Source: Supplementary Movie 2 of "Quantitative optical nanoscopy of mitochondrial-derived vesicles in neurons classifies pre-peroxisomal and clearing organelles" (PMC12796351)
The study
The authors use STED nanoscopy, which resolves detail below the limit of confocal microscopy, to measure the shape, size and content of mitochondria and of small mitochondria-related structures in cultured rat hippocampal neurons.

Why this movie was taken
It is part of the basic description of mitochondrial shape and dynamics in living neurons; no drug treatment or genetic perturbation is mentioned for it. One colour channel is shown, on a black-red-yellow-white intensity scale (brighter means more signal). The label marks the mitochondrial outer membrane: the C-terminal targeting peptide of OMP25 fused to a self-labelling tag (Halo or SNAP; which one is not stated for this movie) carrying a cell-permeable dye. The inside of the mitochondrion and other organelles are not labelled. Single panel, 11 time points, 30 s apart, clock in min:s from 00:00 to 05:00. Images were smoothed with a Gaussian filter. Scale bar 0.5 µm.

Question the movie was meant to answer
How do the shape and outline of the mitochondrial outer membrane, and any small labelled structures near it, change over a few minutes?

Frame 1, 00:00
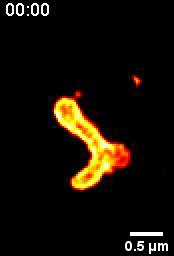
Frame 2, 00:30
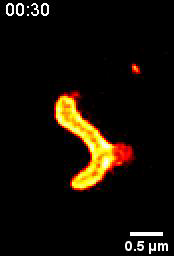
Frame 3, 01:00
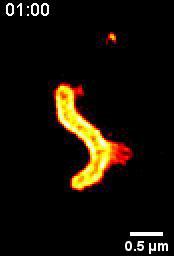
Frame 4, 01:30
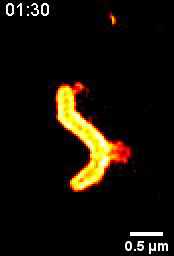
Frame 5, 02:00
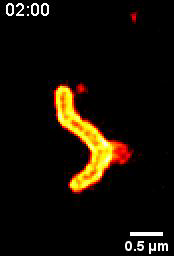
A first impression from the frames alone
The small body stays put while the mitochondrial tip grows up to it and later swings away. Seen: across all 11 frames the body stays in a patch roughly 0.1-0.13 µm wide. It is already a compact spot just ahead of the swollen tip at 00:00. The tip extends until it is level with the body by 01:00, then drifts sideways away from it by 05:00, so most of the relative motion belongs to the mitochondrion. Known: a free particle about 100 nm across in cytosol would normally wander farther in five minutes. Inference: the body is anchored, perhaps on ER or cytoskeleton. Because the order is nearly separate, joined, hooked, separate, the tip may have met and left a pre-existing anchored vesicle. That weakens the notes' leading reading, in which the bud was made during the movie. The body could instead be the fixed end of a thin tubule pulled out before the movie began.

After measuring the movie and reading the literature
Mitochondrial speck barely moves beside shifting tip
A speck of mitochondrial outer membrane about 100 nm across stays within roughly 130 nm for five minutes while the tip of the mitochondrion moves past it and away, but this one recording cannot tell whether the speck budded from that tip or was already there.

What cannot be shown comes first. The body is present in the first frame, so its birth was not filmed. A test for a membrane bridge did not demonstrate one. A single colour at 30 s intervals cannot say what holds the body.

Beside the tip of one neuronal mitochondrion sits one small outer-membrane body. The first reader said that it stays put while the tip grows up to it and later leaves, and inferred an anchored, pre-existing vesicle.

The geometry largely holds for this one body. It stays within 128 nm for five minutes, while the tip rises 210 nm by 01:00 and moves 91 nm sideways by 05:00. The short-arm end hardly moves, so stage drift is small. Simulated free diffusion at 100 nm2/s or more never gave so small a span. The body is restrained.

It is not fixed. It rose 126 nm as the tip rose 185 nm, then fell back, and after 02:00 body and tip wander by similar amounts. The sequence of separate, joined, hooked and separate is not established either. The intensity between body and mitochondrion is high to 01:30 and then falls, but blur from the two objects explains it: strict excess appears in 1 of 11 frames, an uninformative one. An artificial thread at 30% of body brightness is caught in 10 of 11 frames by the lenient criterion and 4 of 11 by the strict one, so a faint thread could be missed.

Stillness does not reveal origin. In Movie 1 a body not separately resolved to 09:00 is isolated from 10:00 at a fission site and stays within 45 nm for seven minutes, although its position correlates with the nearby tip (r = 0.81, n = 8). In Movie 6 a body present from the start stays within 88 nm while a tubule passes and retracts. Each is a single case. Confined bodies were found in 3 of 3 movies measured, but only bodies visible throughout were chosen.

The source paper uses this body as its example of budding, with a 72 nm neck in the first panel. By eye its panels are movie times 00:00, 01:30 and 05:00, although labelled 1', 2', 3'. The movie is compatible with budding but does not record it.

Local retention of small organelles in hippocampal neurites is already known (PMC6307868). I put restraint at about 0.85, budding from this mitochondrion at 0.5 and a pre-existing body at 0.35. What is left is a modest nanoscale measurement and a caution about one published example.

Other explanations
1. Pre-existing restrained body met and left by the tip (first reader; about 0.35). For: present at 00:00; no bridge needed beyond blur; in 1 of 1 case in Movie 6 a body present from the first frame stays still while a tubule passes and retracts. Against: early rise with the tip; stillness does not discriminate, as Movie 1 shows.
2. Still linked by a dim or out-of-plane thread (about 0.1). For: limited separation, one plane, strict blur test has low power. Against: saddle falls to 13% of body brightness by 05:00; body and tip uncorrelated after 02:00 (r = -0.35, n = 7).
3. Fixed end of a tubule pulled out before filming (within the 0.5 for budding or rival 2): not testable here.
4. Artefact (about 0.05): drift rejected by the landmark; display scaling does not move positions; replacement by another body between frames not excluded.

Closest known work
PMC12796351 (source, opened): same body, read as bud, neck and excision; no tracking.
PMC6307868 (opened), nearest known result on stillness: in mouse hippocampal neurites about 60% of peroxisomes (1% static, 59% very short range) and 80% of mitochondria stay near their place over 8 min. Same: small organelles locally retained. Differs: confocal, peroxisomes, micrometre categories.
PMC10998583 (opened): COS-7 mitochondria extend tubules that detach or retract and can give matrix-free outer-membrane vesicles. Differs: non-neuronal, no measure of vesicle stillness in the passages read.
PMC11326776 and PMC8759595 (abstracts only): actin confinement of GluA1 vesicles; ER tethers on peroxisomes. Leads only.
Left as new: one nanoscale measurement that a mitochondrial outer-membrane body stays within 128 nm while the tip moves, and the caution that the paper's budding example begins with the body already present.

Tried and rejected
My earlier reading that bridge brightness of 78% or more in frames 1-4 shows an initial join: withdrawn after the blur control. First segmentations failed at 03:00; their tip figures are discarded. Stage drift rejected. MSD shape as proof of confinement rejected: ratio test p = 0.05 to 0.40 depending on noise. Body brightness over time not used. Stronger synthetic threads (60%, 100%) were not scored because the script stopped. Literature searches for MDV motility after release gave no direct match.

